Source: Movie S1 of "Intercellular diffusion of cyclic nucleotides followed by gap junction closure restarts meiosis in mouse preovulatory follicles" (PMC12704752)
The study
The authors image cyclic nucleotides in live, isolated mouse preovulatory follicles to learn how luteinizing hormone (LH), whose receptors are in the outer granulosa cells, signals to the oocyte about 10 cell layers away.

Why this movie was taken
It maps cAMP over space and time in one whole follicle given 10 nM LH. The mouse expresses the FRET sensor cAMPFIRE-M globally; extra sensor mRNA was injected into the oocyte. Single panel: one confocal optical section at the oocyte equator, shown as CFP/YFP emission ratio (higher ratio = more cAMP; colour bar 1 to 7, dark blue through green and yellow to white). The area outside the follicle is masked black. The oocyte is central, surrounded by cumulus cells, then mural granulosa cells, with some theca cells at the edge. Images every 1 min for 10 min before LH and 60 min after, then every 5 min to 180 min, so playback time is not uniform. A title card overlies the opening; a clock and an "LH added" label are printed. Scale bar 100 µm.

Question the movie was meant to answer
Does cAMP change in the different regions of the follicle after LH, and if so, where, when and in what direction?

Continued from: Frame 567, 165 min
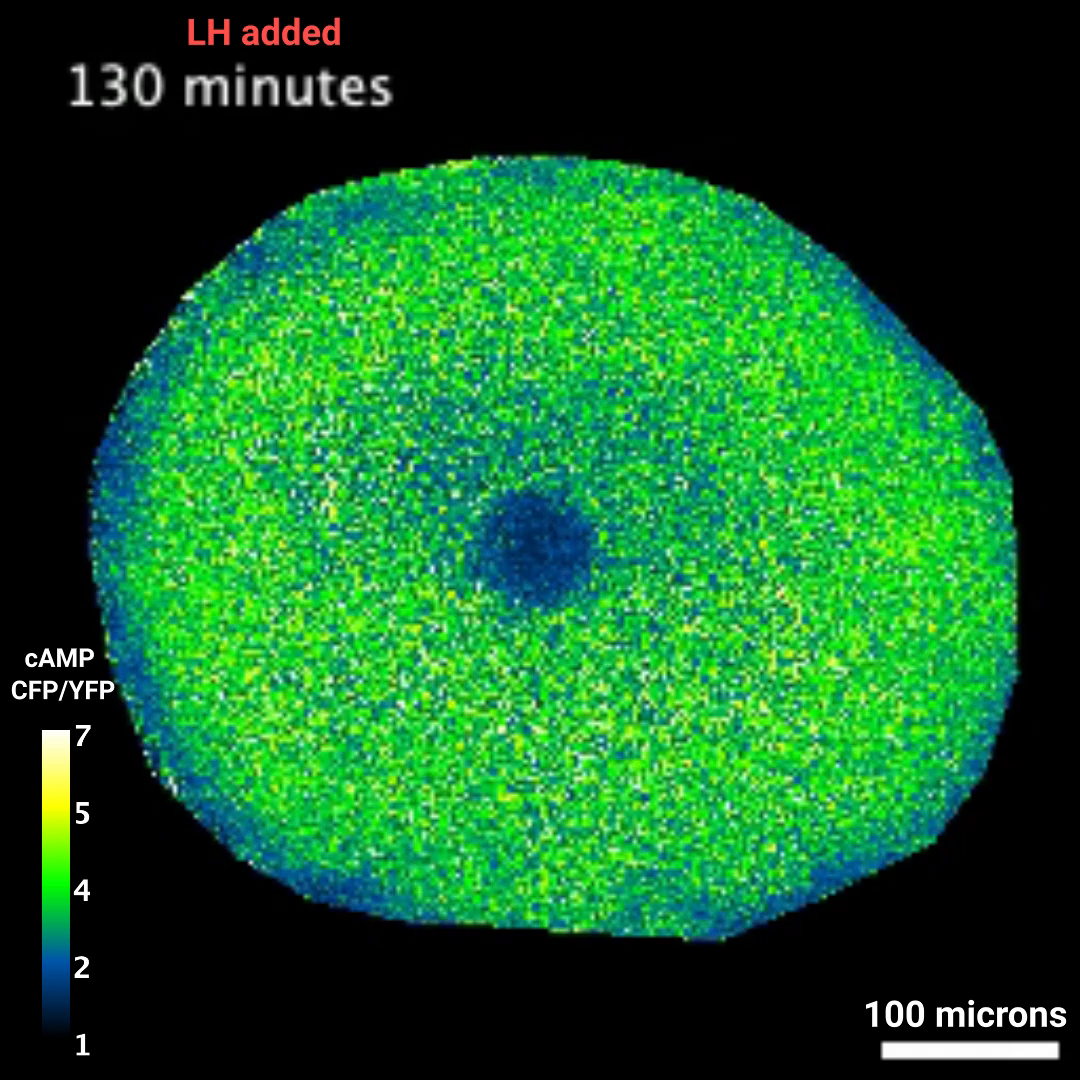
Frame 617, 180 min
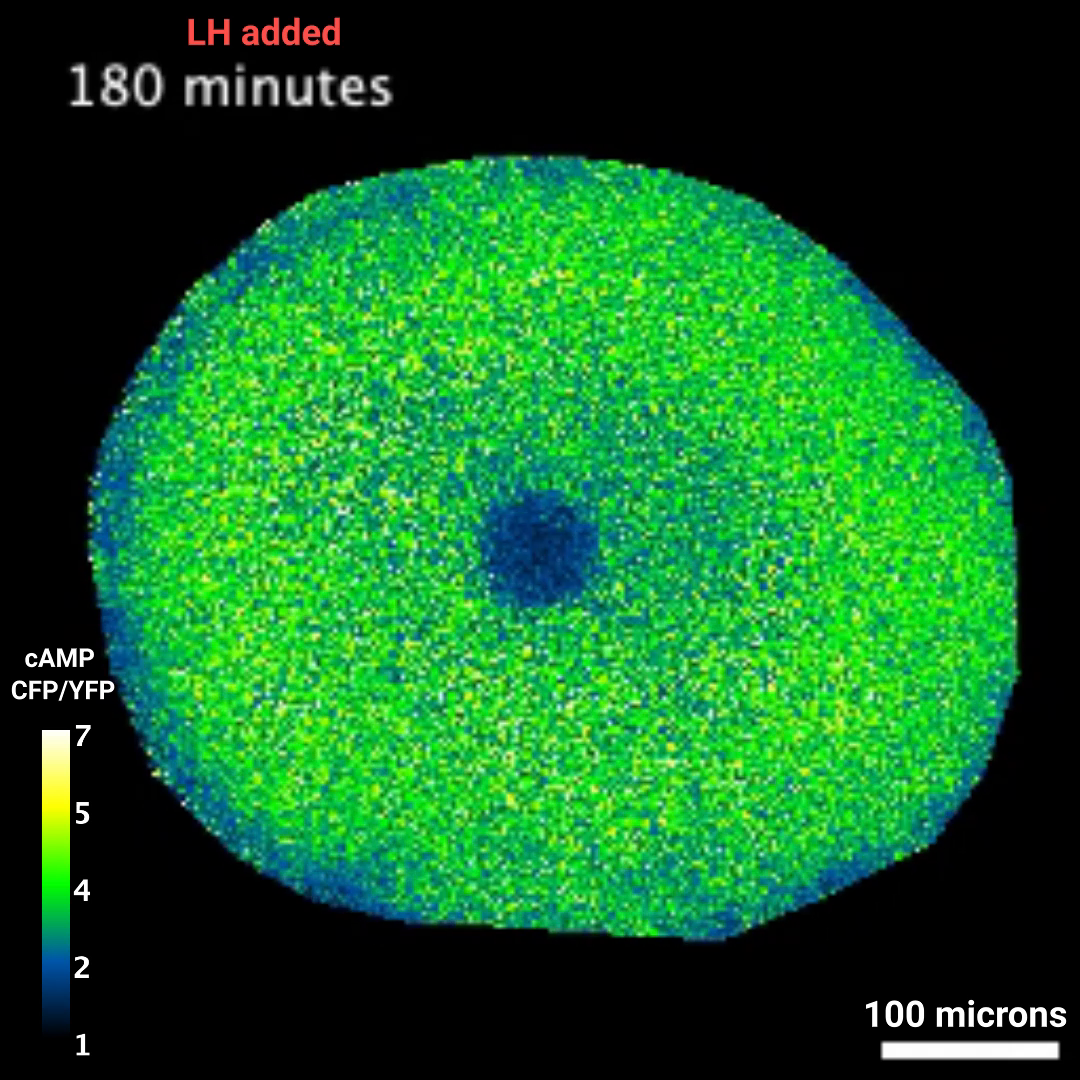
The follicle has settled into two opposite, lasting cAMP states: the oocyte stays low while the granulosa around it stays high. From 130 to 180 minutes after LH the oocyte holds near 2.0, consistently below its pre-LH 2.5, while mural cells hold at about 3.4 to 3.8 and the cumulus at 3.1 to 3.6. Sustained granulosa cAMP suggests that LH receptors keep signalling for hours. The oocyte probably keeps degrading what it makes, through disinhibited PDE3A, and may also be receiving less as gap junctions close.

In other work, LH makes oocytes in isolated mouse follicles resume meiosis (PMC13627737), and a lasting fall in oocyte cAMP is the expected permissive signal, although no nuclear event is visible.

The cumulus recovers to about 3.6 at 135 minutes, dips to 3.1 at 150 to 155 and ends near 3.4, below the 3.9 to 4.0 it held during the first hour, with the deeper dip again on the side that was lowest before LH. The oocyte stays mostly sharp meanwhile, so focus loss alone explains this less well. A partial loss of cAMP supply from mural cells is plausible but unproven. The low rim has not widened in 50 minutes, which favours theca over mural desensitization.

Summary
The follicle relays LH's signal inward through gap-junction-coupled granulosa cells, and its oocyte ends in the opposite cAMP state. Before LH, cAMP was steady and modest, with the oocyte, at ratio about 2.5, slightly above the cumulus at 2.2. By 2 minutes after LH, cAMP rose in the outermost mural granulosa, where LH receptors activate Gs and adenylyl cyclase. Half of the rise was complete at about 2 minutes in the outer rim, 3 to 4 in mural cells, 5 to 6 in the cumulus and 7 to 8 in the oocyte, probably by diffusion through gap junctions. The oocyte peaked near 3.4 at roughly 12 to 20 minutes, then declined, returning to baseline only at about 55 minutes. It was below baseline from about 60 minutes and held near 2.0 from 105 through 180. Mural cells stayed near 3.4 to 3.9. The cumulus held near 4 for an hour, dipped twice, and ended near 3.4. From other work, LH lowers cGMP and frees PDE3A in the oocyte, and also closes gap junctions. Either or both could cause the fall. The movie measures neither, nor meiotic resumption.

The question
Yes: cAMP changes in every granulosa region and in the oocyte, with different timing and direction. Mural granulosa rises first, cumulus next and oocyte last. Mural cells stay raised for three hours, and the cumulus mostly does. The oocyte rises briefly, then falls to a lasting low. The 2- to 4-minute frames show the outside-first rise, 6 to 20 minutes its arrival in the oocyte, 26 to 58 minutes the decline back to baseline, and 95 and 180 minutes the low plateau. The movie answers clearly for sequence and final direction, but only partly for the height of the oocyte's early peak, which stray cumulus light may inflate, and for the cumulus after 65 minutes. This is one follicle, with no vehicle control, and ratios are not concentrations.

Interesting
First, the oocyte keeps a sharp cAMP step against the cumulus (95 and 180 minutes), although minutes after LH the cumulus raised cAMP in the oocyte, with a lag of only one to two minutes. Strong PDE3A activity, later loss of gap-junction entry, or both could explain the change. The step is secure; the cause is not. Test with a PDE3A inhibitor, and by measuring tracer passage between cumulus and oocyte before and after LH.

Second, a lopsided low zone appears around the oocyte at 75 to 90 and 105 to 125 minutes, and weakly later, in almost the same place as the low zone before LH and the last region to fill. It could be cumulus losing cAMP supply as granulosa junctions close, or an antrum and focal drift, since the oocyte's border blurs in the two deep dips. I am unsure which. Test with z-stacks, a cell-border marker and a cAMP-insensitive sensor.

Third, rim patches rise only slightly, from about 1.7 to between 2.2 and 2.9, beside strongly responding granulosa, although theca cells are known to carry LH receptors (PMC13271095). They might be receptor-poor stroma, or theca with fast phosphodiesterase activity or poor sensor readout. The weak response is fairly certain, identity is not. Test with theca and receptor staining, then forskolin plus a phosphodiesterase inhibitor to check whether the sensor can respond.

